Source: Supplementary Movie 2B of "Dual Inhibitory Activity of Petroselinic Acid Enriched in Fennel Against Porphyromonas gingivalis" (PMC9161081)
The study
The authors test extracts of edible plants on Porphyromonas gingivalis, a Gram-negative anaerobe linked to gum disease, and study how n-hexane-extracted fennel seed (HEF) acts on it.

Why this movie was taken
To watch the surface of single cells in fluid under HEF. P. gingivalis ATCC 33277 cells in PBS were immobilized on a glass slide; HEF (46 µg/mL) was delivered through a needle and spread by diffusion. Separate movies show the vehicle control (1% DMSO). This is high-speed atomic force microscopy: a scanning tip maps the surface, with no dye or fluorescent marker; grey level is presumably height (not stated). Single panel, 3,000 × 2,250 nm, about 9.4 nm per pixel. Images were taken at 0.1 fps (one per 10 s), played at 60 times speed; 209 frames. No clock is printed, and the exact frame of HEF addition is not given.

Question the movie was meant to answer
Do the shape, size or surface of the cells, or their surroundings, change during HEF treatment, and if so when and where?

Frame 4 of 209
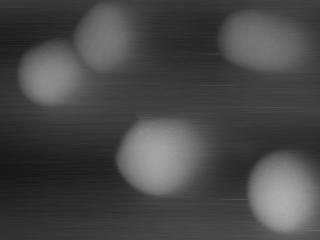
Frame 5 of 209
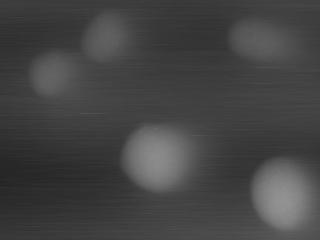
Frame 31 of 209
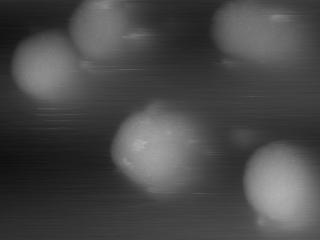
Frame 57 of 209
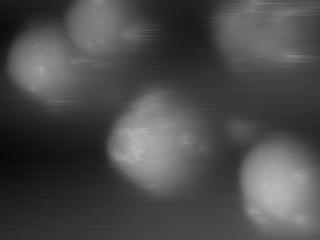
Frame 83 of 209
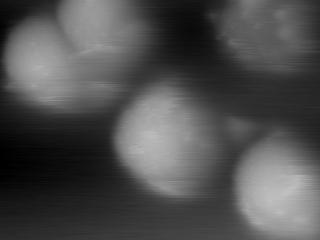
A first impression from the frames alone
The cell with the most obvious surface roughening survives, while a smoother cell bursts. Seen: before frame 50 the central cell carries a bright rough patch, a growing edge nub and flank nodules, yet stays tall to the end. The far upper cell keeps a largely smooth dome, with material mainly at its margins and base, and is the one that swells and bursts. Inference: visible surface particles do not predict lysis here. Roughening and rupture may be separate effects, or blebbing may give the membrane a way to shed strain or inserted lipophilic compounds and so protect the cell. Vesicle release as an envelope stress response is known in Gram-negative bacteria, but protection here is a guess from two cells.

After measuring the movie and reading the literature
Rough bacterium outlasts smooth neighbour, but probably not unharmed
In one film of five gum-disease bacteria under a fennel extract, the cell with the roughest top does not collapse while a smoother neighbour bursts, but the rough cell roughly doubles in area and suddenly bulges on one side, so the film does not show that it survived or that roughness protects.

What would settle this, a viability or permeability marker and many cells, is not in the movies. The claim below covers five cells in one field.

The first reader noted that the roughest cell (centre) survives while a smoother one (far upper) bursts, and guessed that blebbing might protect. The surface contrast is real. From about frame 28 the central dome gains a bright patch, edge nub and flank nodules. At frames 47-51 its roughness is 2.25% of dome height, against 1.43% for the far-upper cell; four vehicle cells stay at 0.5-1.0%. The far-upper cell swells and collapses between frames 55 and 56, leaving a particle-strewn remnant. It was not always smooth: a passing patch at frames 31-35 nearly equalled the central one.

'Survives' is not shown. All five cells enlarge; the central one roughly doubles in area, like the lower-right cell that the authors call exploded. At frames 83-92 its upper-right flank rises from 38% to 72% of dome height. This remains after correcting for the cell's own shift, while three other flank points stay flat. The bulge resembles extrusions that the authors mark in two other regions. Whether it is leakage is untested. Against this reading, the dome itself falls only about 8% and never collapses. Late height does not help, because the burst cell regains its earlier height ratio.

Does roughness order fate? By one measure the two of five cells not annotated as burst are the roughest, which chance gives one time in ten; a second measure loses the order. In Area-3 three cells were similar beforehand, the slightly rougher one growing a protrusion without clear collapse; this leans weakly toward the first reader but is not a test. Two vehicle movies show no burst, and their largest local rise is 7.6% against 31-36% at the marked events here.

The paper shows three bursts (Fig 1D b-d) and plots three cells that all explode at matching times (Supp Fig 4). It does not annotate the central cell or compare roughness with fate. Its fixed-cell images show vesicle-laden and cleaner cells under one dose. The nearest other paper, on curry leaf extract, reports growing blebs in P. gingivalis under a lethal treatment. Vesicles protecting E. coli from peptides are known from bulk assays.

Best reading, about 0.6: ordinary variation in pace and form of one damaging process. Protection remains a weak possibility, and what the patch is made of cannot be told.

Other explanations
1. Blebbing protects. FOR: by fixed dome patch the 2 of 5 cells not annotated as burst (C, UL) rank first and second (chance 1 in 10); Area-3's slightly rougher cell also did not clearly collapse; hypervesiculating E. coli survive peptides better (PMC3248377). AGAINST: UL exceeds UM and FU by only 0.1 point; order lost with another mask; C enlarges and bulges. 0.08.
2. Roughening and rupture are independent; outcome set by prior cell state, attachment or extract arrival. FOR: LR is smoothest yet goes about 6 min after FU. AGAINST: n=5 cannot separate it from the lead. 0.2.
3. Patch is extract deposit or tip-dragged debris. FOR: HEF is lipophilic, particles also lie on glass, features are streaked along the scan. AGAINST: patch stays with one cell for about 50 frames while neighbours are smoother; SEM shows HEF-induced vesicles. Composition cannot be read from height. 0.12 as the whole explanation.
4. Drift or grey scale. Rejected for the roughness, FU burst and C's bulge; it does undermine 'stays tall' and part of the dome fall.

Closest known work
PMC9161081 (source, opened): same cells, swelling, bursts and vesicles; no roughness-versus-fate comparison.
Nearest other paper, PMC8538566 (opened, passages): curry leaf extract on P. gingivalis by the same HS-AFM; blebs grow from 7 to 28 min and cells are killed within 30 min. Same: blebbing over many minutes goes with death; no rupture is reported in the passages read. Differs: another extract, no per-cell fate found.
PMC3248377 (opened, passages): hypervesiculating E. coli survive polymyxin B and colistin better; bulk assay. PMC8386409 (opened, passages): vesicles protect against host-defence peptides; bulk, sublethal. PMC4834629 (opened, passages): explosive lysis of round P. aeruginosa cells makes vesicles, with variable round-cell survival; endolysin-driven.
Left as new: only that, in one field, the cell roughest before the first burst is not the first to burst and later bulges locally. None of seven searches (titles and openings) showed such a comparison.

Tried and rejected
Peak height as survival readout: rejected. Whole-half-height roughness: kept as a sensitivity test, it went against the ranking. Fixed-box bulge trace: partly cell shift, replaced by the shift-corrected trace. Whole-field bulge detector: found the LR and bridge events and little in vehicle, but each frame's top hit was LR or bridge, so it did not single out C's smaller bulge. First Area-2 tracking failed, replaced in a check. FU tracking positions late in the movie are not used.

